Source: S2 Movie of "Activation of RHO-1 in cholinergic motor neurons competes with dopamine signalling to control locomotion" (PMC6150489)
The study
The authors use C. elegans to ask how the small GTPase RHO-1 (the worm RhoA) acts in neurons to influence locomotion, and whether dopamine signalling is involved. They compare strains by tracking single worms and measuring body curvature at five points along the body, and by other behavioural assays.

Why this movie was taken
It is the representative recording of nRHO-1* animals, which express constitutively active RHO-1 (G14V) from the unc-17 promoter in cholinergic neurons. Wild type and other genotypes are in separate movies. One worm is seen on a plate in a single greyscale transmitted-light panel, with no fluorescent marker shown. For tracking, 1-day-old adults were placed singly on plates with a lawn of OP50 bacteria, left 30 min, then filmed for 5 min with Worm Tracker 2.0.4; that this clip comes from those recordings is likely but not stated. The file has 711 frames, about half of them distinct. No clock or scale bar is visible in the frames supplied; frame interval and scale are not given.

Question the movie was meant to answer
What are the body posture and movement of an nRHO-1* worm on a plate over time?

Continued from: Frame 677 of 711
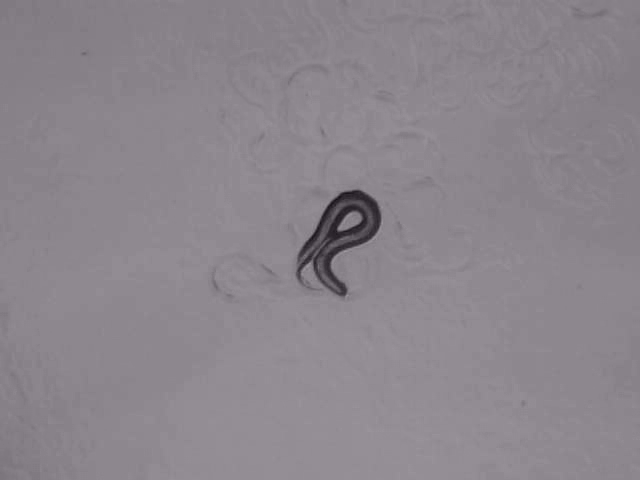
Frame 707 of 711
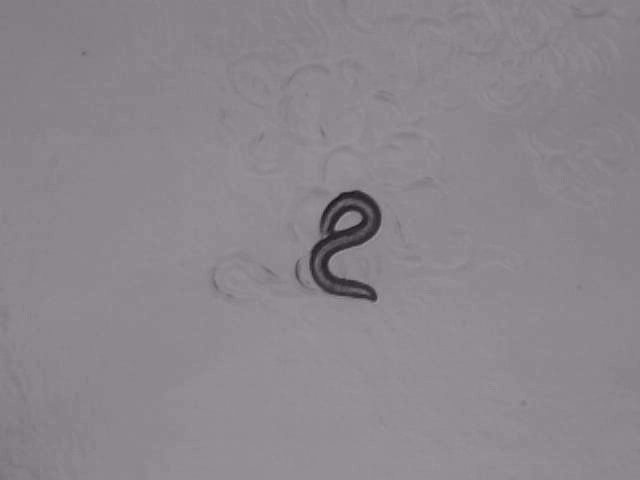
The worm keeps crawling forward and, for the first time in this run, turns its head back before the bend closes on the flank. The bend deepens toward a half circle as the tip curls up, then the tip straightens and begins to veer to the other side in the last frames. The tail withdraws steadily to the crossing, and both ends move by roughly a seventh of body length while the upper loop stays nearly fixed, so sliding remains efficient.

Late switching is therefore common but not obligatory. Drive to the two sides can alternate sooner, with contact playing no visible part, although each bend remains deep. Excess acetylcholine release could still explain that depth, but so could weak opposing relaxation.

A stationary crescent remains where the trailing end lay, so much of its whip-like shape was groove. The leading tip's side-to-side swing fits a head, as does its direction of travel since the last switch.

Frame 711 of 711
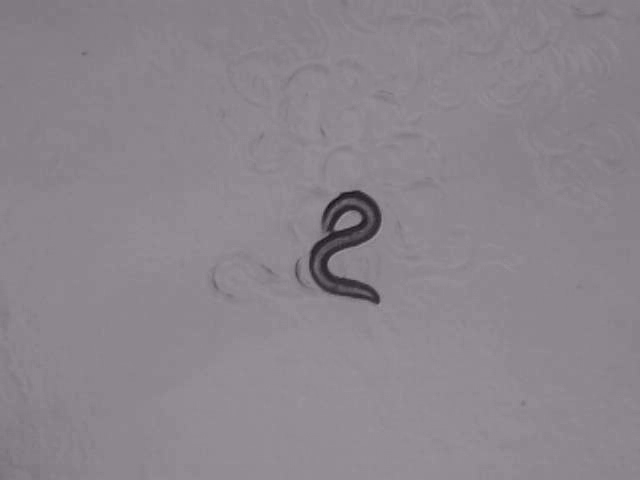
The worm keeps crawling forward and carries on the early switch of bending side: its head advances by only a few hundredths of body length and turns a little further away from the old bend, while the tail slides slightly further around the upper loop. Both bends hold their places, so propulsion still involves little slip. The tip swings in open space, so muscle on the newly inner side is probably starting to contract, although the movie ends before a full opposite bend forms.

Over the whole movie, the worm keeps wave propagation, dorsoventral alternation and both travel directions, but bends deeply and often switches sides late. The wild-type animal in the companion movie bends about half as deeply and travels several body lengths, whereas this worm shifts by about a third of one. Excess cholinergic drive from active RHO-1 is a plausible cause, perhaps with altered excitability through NCA channels, but this movie alone cannot separate these from weak opposing relaxation, or test any role for dopamine. The translucent end probably marks the head, so the worm backed up twice and crawled forward twice.

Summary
Worms crawl by passing alternating dorsal and ventral muscle contractions along the body. Cholinergic motor neurons excite one side and, through GABAergic neurons, relax the other. Here those cholinergic neurons carry active RHO-1, which in earlier work raised acetylcholine release onto body-wall muscle (PMC3046162).

One end is translucent like the head of the wild-type animal in the companion movie, and the other dark like its tail, so head and tail can probably be assigned. The worm opens in reverse, closing a tail loop to one side by frame 37 and to the other by 109. Near frame 130 it turns to forward crawling, and its head winds into a spiral and then pushes out across the coil (183–251). From about 251 it backs out, repeating the figure of eight (379). From about 495 it crawls forward again: its head hooks round (583–619), slides along the flank and bends the other way (649–711). Throughout, the body slides through nearly fixed curves, so propagation works with little slip. Bends often switch late, which probably reflects prolonged excitation, though weak GABAergic relaxation would also fit. No frame interval is given, so speed is unknown.

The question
The movie answers posture clearly and movement partly. The nRHO-1* worm adopts very deep bends, hooks and closed loops (frames 37, 109, 379, 619), and one spiral (183–227). Where its outline is open, it turns through about 150–180° within a quarter of its body; the wild-type animal reaches about 80°. It is not paralysed: it slides along its own path, alternates sides (67–87, 397–429, 649–677) and switches direction three times. Its centre shifts by only about a third of a body length (compare 1, 109 and 711), whereas the wild-type animal travels about three body lengths in a clip of similar frame number, although the frame intervals may differ.

Speed cannot be measured. With one animal of each genotype, the difference fits RHO-1 activity but its usual size is unknown, and a role for dopamine is not tested here.

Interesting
1. The worm often changes bending side only after its tip meets the flank (37–67, 379–397, 619–649), yet switches without contact at 707. Touch or deflection may help end a prolonged bend. Confidence is low to moderate. Test with muscle calcium imaging, touch-insensitive mutants and channels that prevent self-contact.

2. Both forward runs open with a deep head turn like an omega turn, but to opposite sides of the body, each continuing the bend in which the head already lay (137–227, 529–619). Typical wild-type escape omega turns are ventral (PMC3614513). Persisting drive or stretch feedback may set the side, although the surrounding body may guide the head. Confidence is low to moderate. Test by scoring turn side against the preceding bend in many animals with the vulva marked, and by imaging head motor neurons.

3. The body slides efficiently but goes almost nowhere, and looping tracks nearby suggest earlier circling. Deep bending may limit foraging without weakening propulsion. I am fairly sure of the separation here, not of its cause. In other work dgk-1 mutants are not loopy, while NCA loss suppresses the neuronal phenotypes of activated Rho (PMC5638609), so excess transmitter release through DGK-1 may not be enough to explain the posture. Test by measuring slip and dispersal together while reducing NCA activity or acetylcholine release, or restoring GABAergic relaxation.

